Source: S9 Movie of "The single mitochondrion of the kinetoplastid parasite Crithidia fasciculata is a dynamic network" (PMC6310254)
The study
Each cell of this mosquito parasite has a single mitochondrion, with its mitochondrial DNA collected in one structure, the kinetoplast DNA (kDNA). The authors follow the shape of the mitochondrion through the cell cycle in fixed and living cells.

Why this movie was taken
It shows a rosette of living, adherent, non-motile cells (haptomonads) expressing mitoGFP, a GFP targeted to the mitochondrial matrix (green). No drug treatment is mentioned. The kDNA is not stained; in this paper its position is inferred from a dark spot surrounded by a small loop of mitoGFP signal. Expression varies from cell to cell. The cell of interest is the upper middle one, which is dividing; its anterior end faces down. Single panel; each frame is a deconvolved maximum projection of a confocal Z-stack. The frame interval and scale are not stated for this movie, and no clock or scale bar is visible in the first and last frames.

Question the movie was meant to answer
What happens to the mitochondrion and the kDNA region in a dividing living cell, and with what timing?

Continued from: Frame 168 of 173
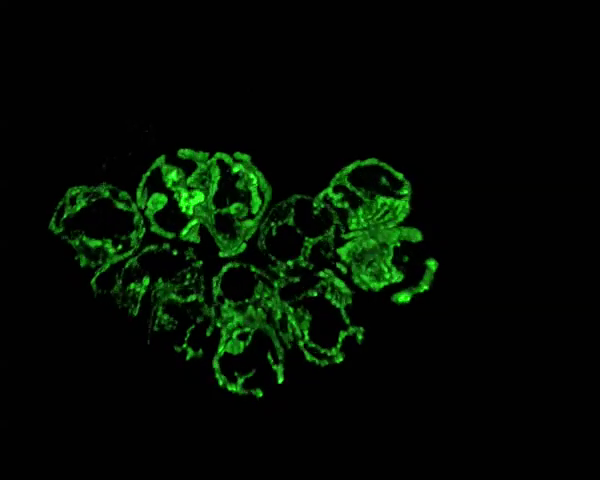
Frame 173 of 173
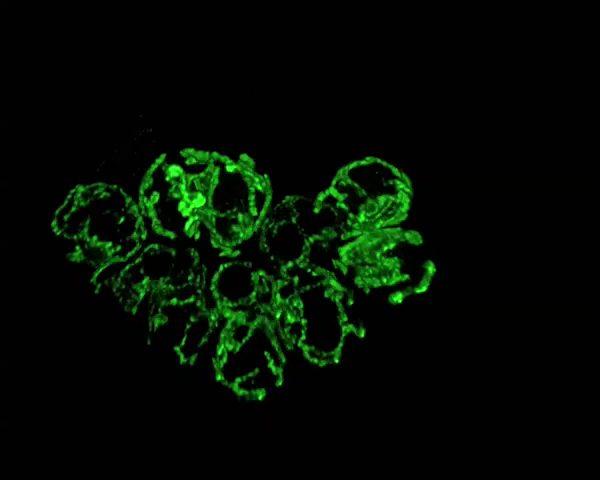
The dividing cell ends the movie with its mitochondrion still shared between two halves. In the tapered compartment, the knobbed stalk thickens, then shortens toward the midline, briefly showing a dark-centred ring before dropping from view. It lies where that half's presumed kDNA loop has repeatedly appeared, though a retracting tubule tip could look the same. A thin strand then spans the compartment from midline to flank, perhaps a new fused bridge. The compartment's tapered anterior end rounds out, with a short piece lying just in front of it.

In the other half, the swollen end of the flank arm shrinks to a small loop, probably as matrix redistributes or the tubule uncoils. The lobed mass beside the midline persists, hiding any kDNA loop there, and the gap between arm and crossbar lobe remains.

The halves still meet at the midline and posteriorly, so the organelle has not visibly divided. Since paired loops appeared much earlier, separation of the kDNA region probably precedes mitochondrial division by a long interval.

The bright neighbour's rod stays apparently detached, while its inter-lobe gap sharpens again on one side, as expected if it too is dividing.

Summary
Each Crithidia cell houses its mitochondrial genome in one mitochondrion, here a network of matrix-filled tubules and sheets beneath the cell surface. The dividing cell must partition both. Times are frame numbers, because no interval is given.

At frame 1 its mitochondrion is an almost closed peripheral ring crossed by a midline strand, which carries one presumed kDNA patch near its anterior end. This patch swings from side to side until about frame 49. Lobes stand on both sides of the strand at 51, and each half holds a dark-centred loop by 58–63. The peripheral network then breaks up, most strongly in one half (79). That half is partly repaired by 97–116, breaks again by 128, and rejoins the anterior crossbar by 157. The opposite half gathers matrix into a compact mass (116), unfolds it (128) and gathers it again (168). By frame 173 the organelle forms two more distinct halves that still meet at the midline and posteriorly.

Neighbouring cells also extend, break and reconnect tubules. The bright two-lobed neighbour is probably dividing too, so the fainter cells are the better comparison. The likely processes are fission, fusion and tubule movement, although projection, tilt and tubules leaving the imaged depth could mimic some breaks and contacts.

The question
The kDNA region probably separates first, and the mitochondrion is still undivided when the movie ends. One presumed kDNA loop becomes two between about frames 49 and 59. Facing loops return at 79, 84, 93, 98–101, 116 and 136, usually on stalks beside the anterior midline. In another dividing haptomonad of this study the loops move just as freely, so their mobility does not argue against kDNA. Without a DNA stain, mobile tubule ends remain a weaker alternative.

The halves stay joined for at least 110 frames after the clear pair at 63. The midline splits into parallel strands with a narrow seam (142–153), yet they still converge at 157 and 173, so no complete separation is visible. Without a frame interval, only the order can be given, not absolute timing.

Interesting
1. The presumed kDNA loops swing and change stalk length throughout (frames 2–20, 58–69, 79–101, 157–171). In *Trypanosoma brucei* the kDNA is linked to the basal body [PMC5764417], so moving basal bodies could carry the loops, or the surrounding tubules could flex. I am fairly sure of the motion and moderately sure that these are kDNA. Labelling kDNA and basal bodies in living cells would test both.

2. The peripheral network breaks and rejoins while the midline connection persists (79–157). The cell may keep a stable central link until late division, with its edges free to remodel. I am fairly sure of the pattern, less of true fission. Photoactivating matrix GFP in one half would test continuity; depleting the dynamin-like protein would test the mechanism.

3. The two halves remodel unequally: one fragments and rebuilds, while the other repeatedly concentrates matrix (79, 116, 168–173). Daughters might inherit different amounts of mitochondrion, or tilt might exaggerate this. I am moderately sure of the asymmetry and unsure of its consequence. Volume measurements through completed division, with a membrane marker, would test it.

